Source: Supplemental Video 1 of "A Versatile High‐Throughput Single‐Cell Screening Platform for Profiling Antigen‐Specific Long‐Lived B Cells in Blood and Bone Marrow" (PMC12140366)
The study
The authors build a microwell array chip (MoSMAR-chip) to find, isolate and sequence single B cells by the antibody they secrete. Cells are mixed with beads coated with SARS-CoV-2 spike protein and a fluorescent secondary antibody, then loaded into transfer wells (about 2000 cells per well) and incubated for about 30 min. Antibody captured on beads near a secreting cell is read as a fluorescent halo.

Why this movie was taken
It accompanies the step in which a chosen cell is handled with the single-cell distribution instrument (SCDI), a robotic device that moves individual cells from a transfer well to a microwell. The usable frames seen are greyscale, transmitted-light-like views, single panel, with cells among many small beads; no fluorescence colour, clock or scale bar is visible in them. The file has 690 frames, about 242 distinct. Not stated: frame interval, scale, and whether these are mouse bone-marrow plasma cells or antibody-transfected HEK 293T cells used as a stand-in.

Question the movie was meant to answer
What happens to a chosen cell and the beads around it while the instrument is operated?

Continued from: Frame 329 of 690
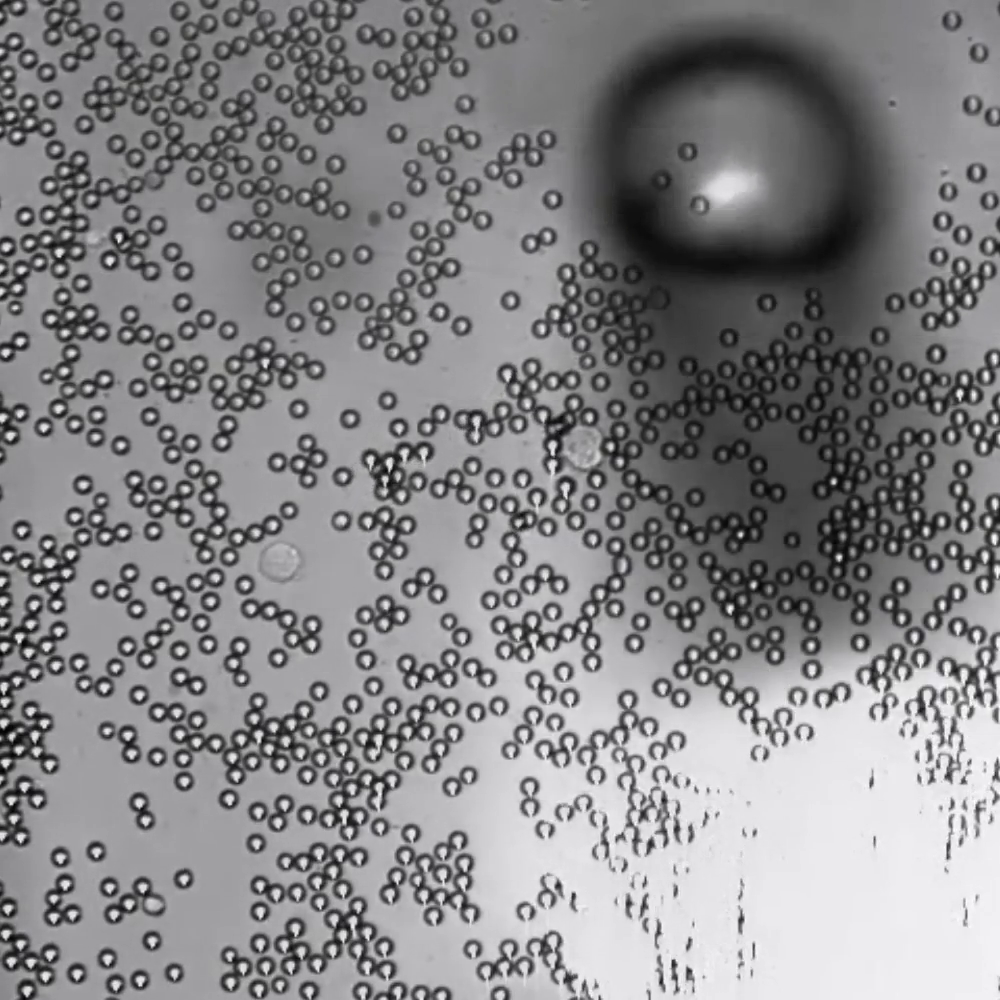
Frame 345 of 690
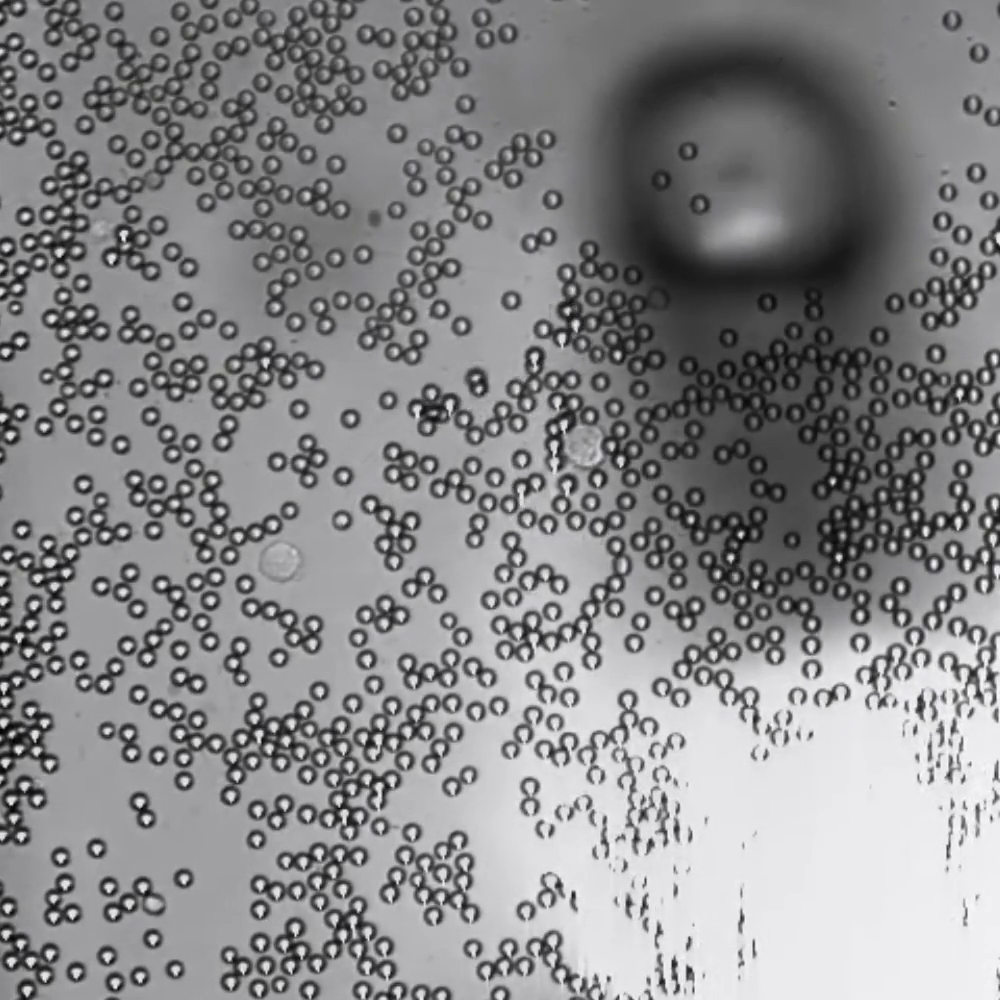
Fluid is probably still being drawn toward the tip, now moving loose beads without detaching the remaining cells. After rising a little further, the tip holds almost steady, yet several beads left of the granular cell travel a few bead widths toward it, mostly late in the interval. That weakens my idea that the lift alone drew the fluid in; residual suction is more likely. The movers are mainly heaped beads, which stand higher in the faster flow, while most beads resting on the floor barely move, even near the tip.

The granular and smoother cells stay round and in place. Lying low in slow flow, perhaps with some adhesion, they show no visible strain or rupture.

One bead appears briefly at the far rim, then is gone, and a faint blurred spot appears inside the mouth. The spot could be that bead or other drawn-up material; it cannot be identified as the captured secretor. The three floor beads beneath the mouth stay put, and no cell has reappeared among them, so capture remains likely.

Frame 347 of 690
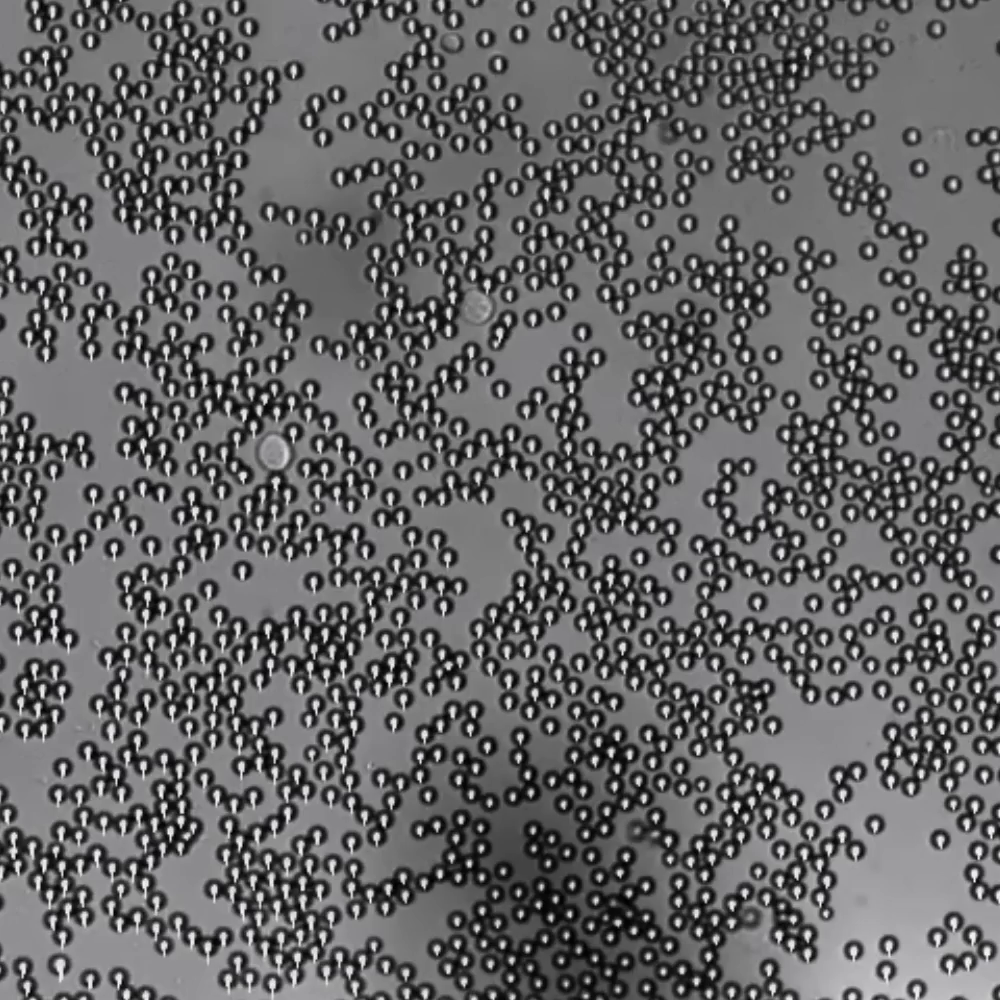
The movie has moved to a different group of cells, so this is not the earlier layer recovering after pickup. Between two nearly adjacent frames almost every bead position changes, the bare patch disappears, and the two obvious cells sit at a new spacing from each other. Flow could not rearrange heavy, settled beads so completely and leave them so still. A cut or a stage move to another region or well is the likely cause.

This bead layer is denser and, with no rim in view, looks undisturbed. A rounded granular cell has beads close beside it and a smoother round cell lies apart. Both have compact outlines, but secretion cannot be read without fluorescence. So many beads make this unlikely to be the receiving microwell, and the first secretor's delivery and survival remain unseen.

A soft dark patch much like the earlier one lies within two cell widths of where that one was, so it probably belongs to the optics. A second, broader dark area away from both cells resembles the corner shadow that came before the tip in the first group, so the tool may already be waiting above.

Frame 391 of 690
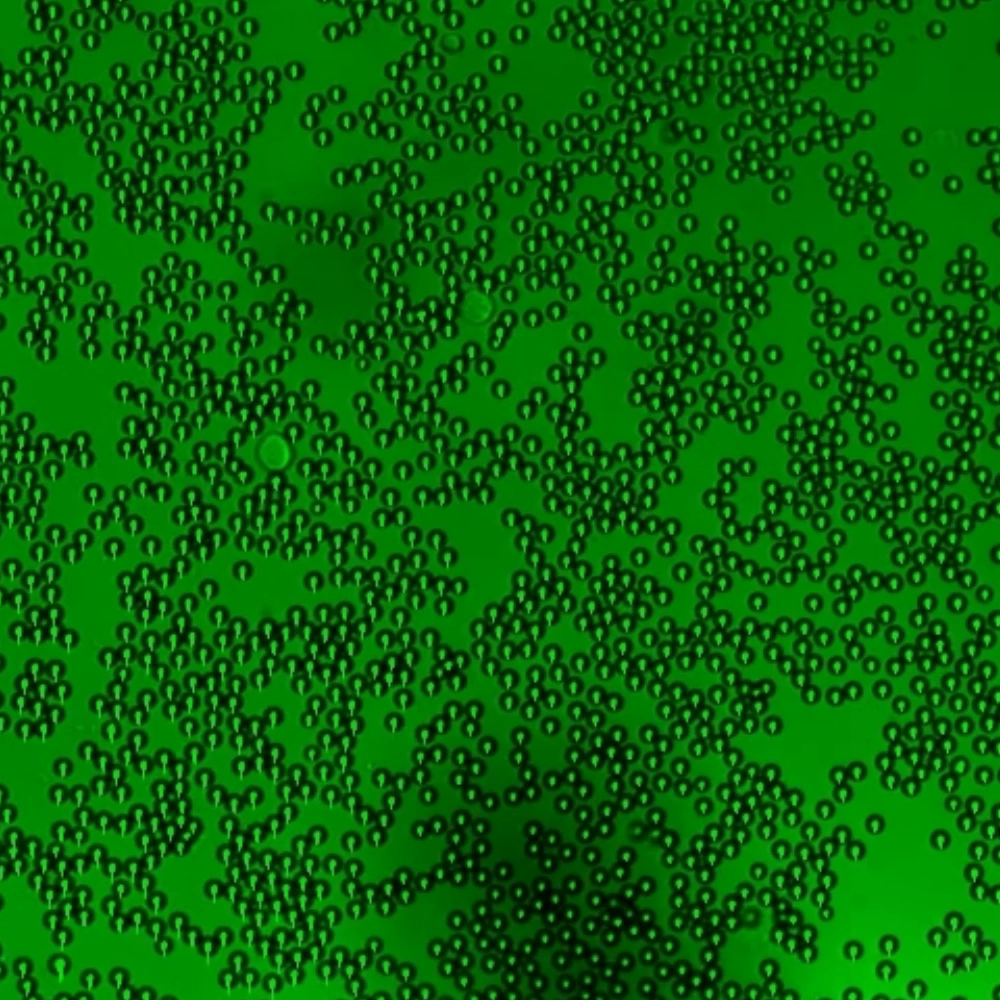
The second group of cells and beads stays at rest, with no sign of secretion yet readable. The granular cell and the smoother, separate cell keep their rounded outlines and bead neighbours, so neither visibly swells, ruptures or crawls. Even loosely placed beads hold their positions, unlike the heaped beads that drifted toward the tip in the first group. No appreciable suction or flow is therefore reaching this layer, and any antibody released here would spread mainly by diffusion, keeping capture local to its source.

The abrupt tint at the end is not antibody signal, because it fills empty medium while beads keep their dark rims and no cell gains a halo. The same change came before the fluorescence view in the first group, so the instrument is probably starting to screen these cells too. Until fluorescence appears, a spike-specific secretor and a silent cell would look alike, and beads close to the granular cell say nothing about binding.

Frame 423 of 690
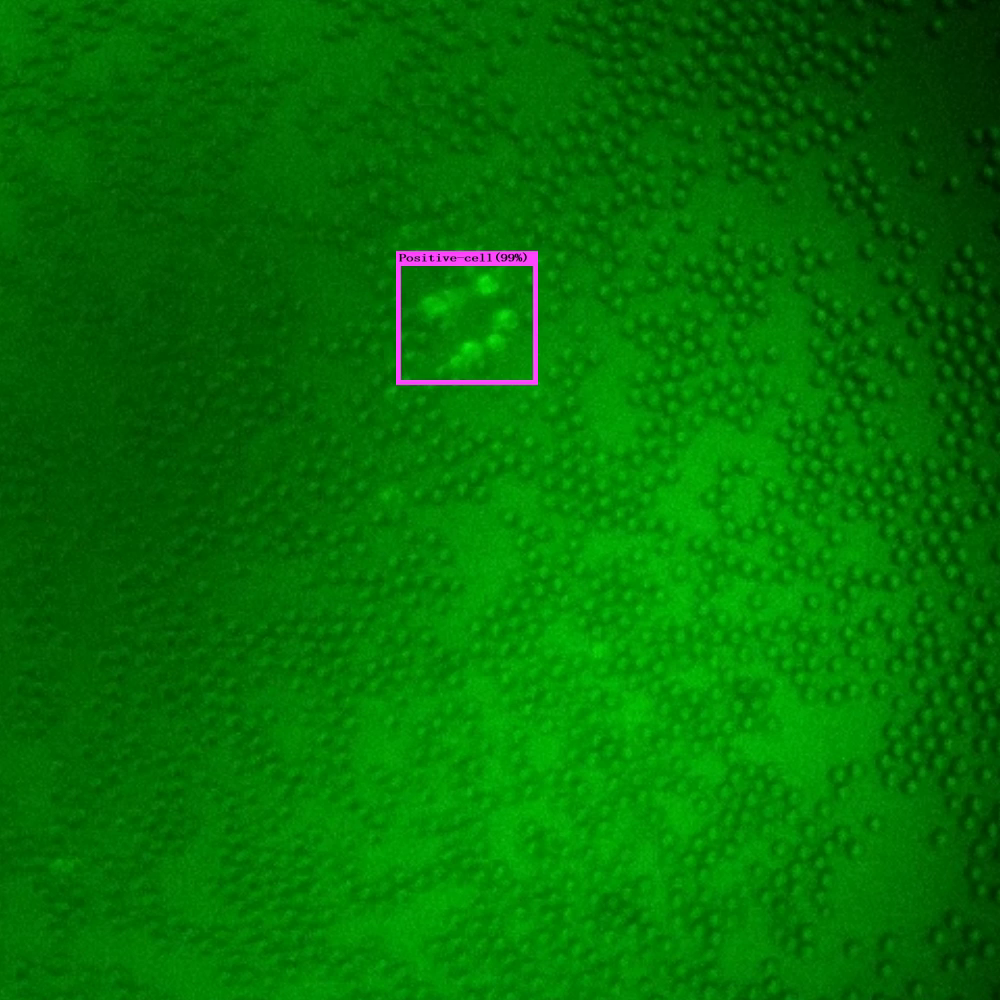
The granular cell in this second group is now the likely spike-specific secretor. In fluorescence about half a dozen beads shine in a broken ring around its position, within roughly one cell width of its edge, and the software calls it positive at 99%. Antibody leaving the cell is probably most concentrated there, so these beads have bound most of it and gathered secondary antibody. The centre of the ring stays dark, so the label sits on beads rather than in the cell, which argues against a dead cell soaking up secondary antibody. Leakage of antibody from a damaged cell is not excluded.

The smoother cell has no halo, so any spike-binding secretion from it is below detection. The granular cell of the first group was also dark, so granular appearance does not predict specificity. The uneven background glow crosses cell-free medium and follows no cell. Beads still legible keep their positions, so the halo was probably built during incubation, and no pickup has begun.

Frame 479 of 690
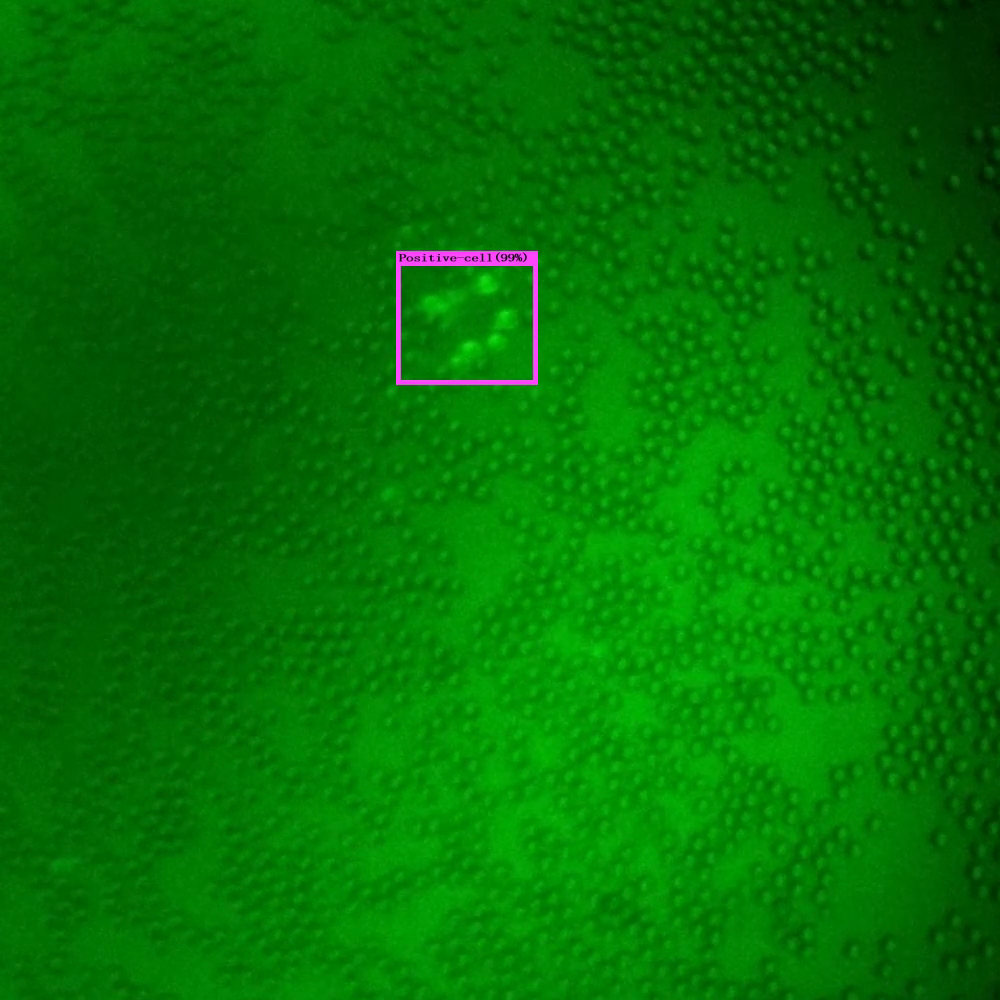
The second secretor and its halo did not visibly change: the same half-dozen beads keep the secondary-antibody signal in the same broken ring, the centre stays dark, and no new bead lights up. The captured antibody is therefore staying on its beads, as in the first group. Unchanged signal does not mean secretion has stopped, since this stretch is probably too short to add visibly to what accumulated during incubation. The gaps in the ring are not simply missing beads. Before the fluorescence view, several beads lay against or close beside the cell where the ring is dim, while one bead farther out on that side is brighter. Uneven spike coating, late arrival of some beads, stacked beads out of focus or directional release could each explain this, and the halo cannot choose among them.

A faint bright spot well outside the ring persists too; it could be a weakly labelled bead or particle, and it does not identify another secretor. Small shifts in the diffuse glow follow no cell. Beads that can be followed hold their positions, so no suction has reached this layer and pickup has not visibly begun.

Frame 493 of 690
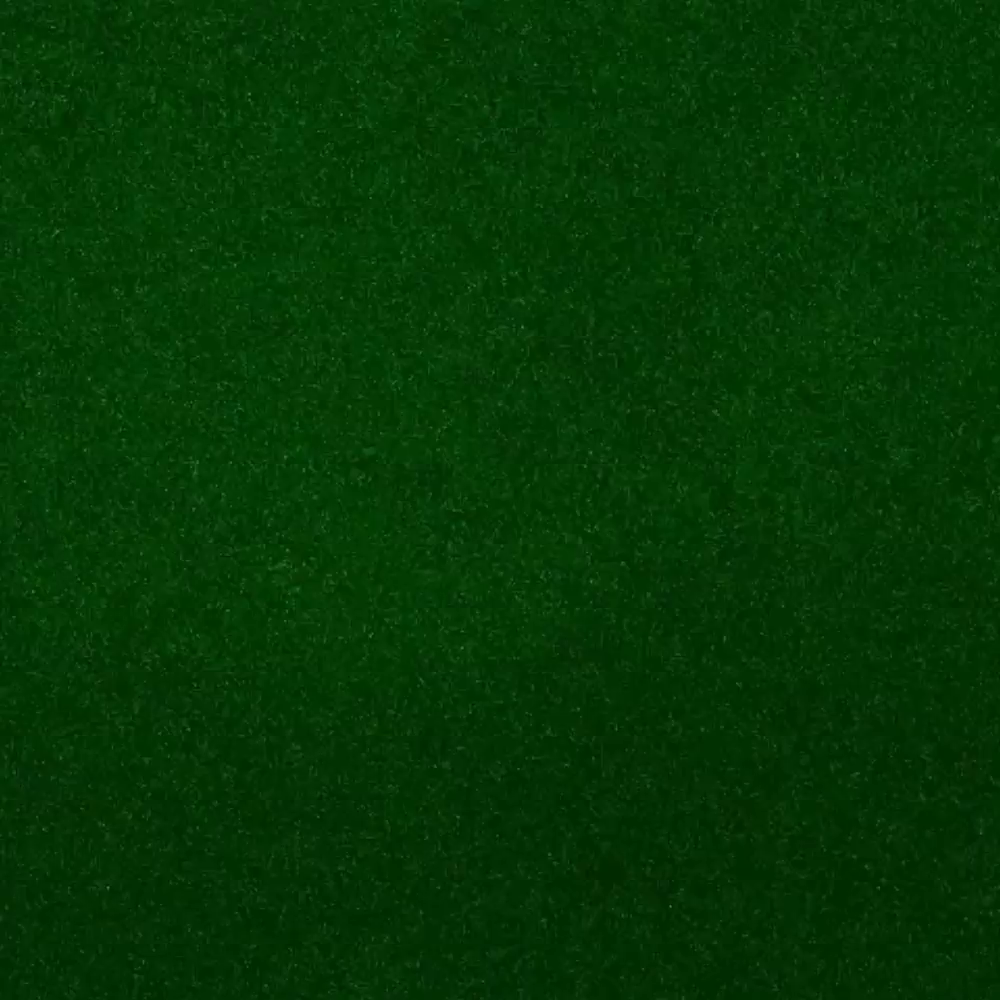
The second secretor, its halo and every bead have dropped out of view together within about two frames, so this is a loss of light or a change of view, not a biological event. Antibody coming off the beads, or bleaching of the secondary antibody, could dim the halo, but neither would erase the outlines of unlabelled beads at the same moment. Suction was local in the first group and could not clear a whole layer this fast without leaving any visible trace.

What remains is grainy noise over a faint, slowly shifting glow that follows no cell or bead. Illumination was probably switched off between channels, although a stage move or an empty field would look similar. The first group returned to transmitted light after its fluorescence view, and this group may do the same.

Nothing here tells us whether the secretor is still in place, intact or secreting, and no pickup can be claimed.

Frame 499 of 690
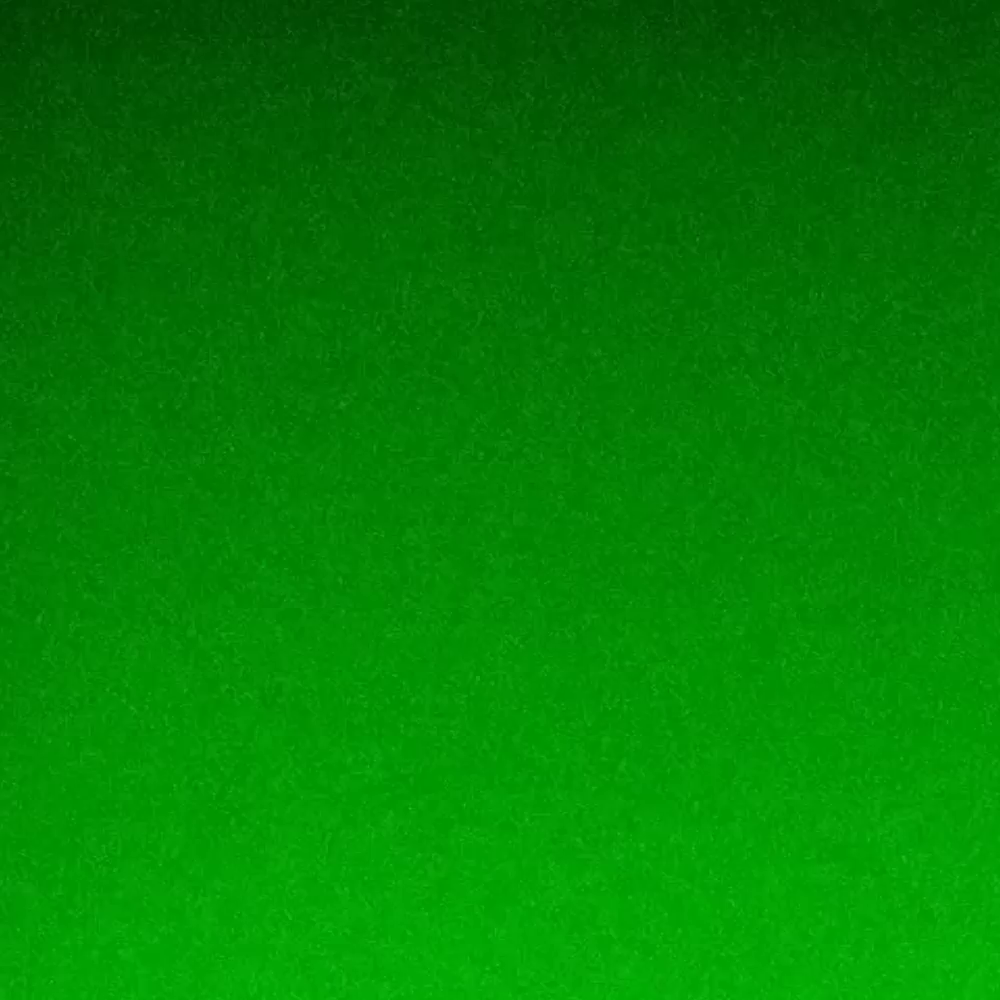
The second secretor and its halo still cannot be followed, so this interval shows nothing about whether the cell is secreting, intact or in place. After a moment of complete darkness, light has returned strongly, but it forms one smooth gradient across the field, and no cell, bead or halo stands out against it. Fluorescent antibody released from one cell would instead fade outward from that cell, and antibody coming off half a dozen beads could hardly light a whole field within a few frames.

The glow is therefore probably instrumental, such as a lamp or channel change with the camera overexposed. The first group passed through the same dark moment and the same smooth gradient when its fluorescence view ended, and its cells and beads then reappeared in their old places. That precedent makes a stage move or a cleared layer less likely here, although this frame alone cannot exclude either. No tip outline is visible, so there is still no evidence of pickup.

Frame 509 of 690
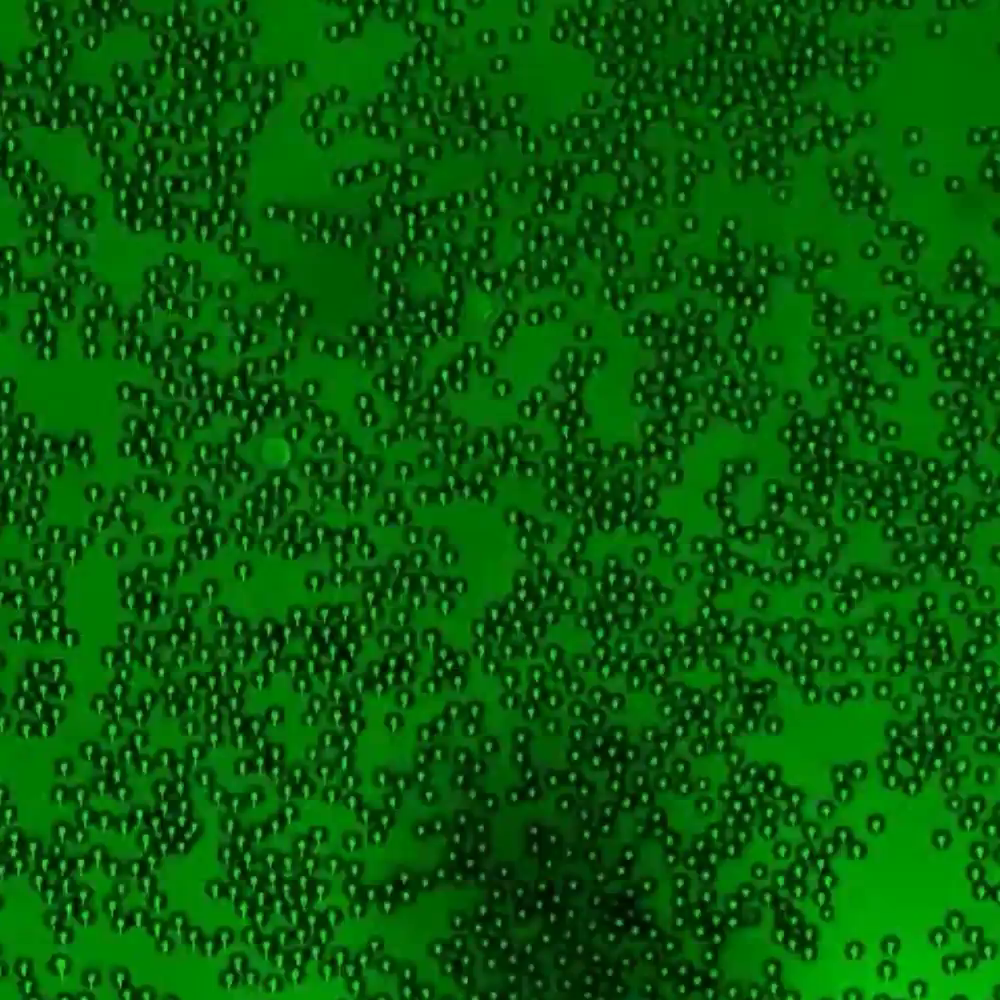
The second secretor is still in place: the same granular cell, the same smooth neighbour and the same bead layer have come back into view, including the small clump beside the secretor. The uniform glow gave way to near darkness with beads faintly showing on one side, then the whole layer appeared sharply within a few frames, almost every bead where it was before the fluorescence view. The blank interval was therefore an optical change, and neither suction nor a stage move disturbed this group.

The smooth cell's crisp edge suggests an intact membrane. The secretor looks fainter than before, but contrast is low in this returning view, so its condition cannot be judged from that.

The tint fills empty medium and nearly every bead has a bright lensed centre, so neither reports antibody. The broad dark area seen when this group first appeared is still there and may be the tool's shadow. Beads beneath it form no cleared patch and no rim is visible, so pickup has not visibly begun.

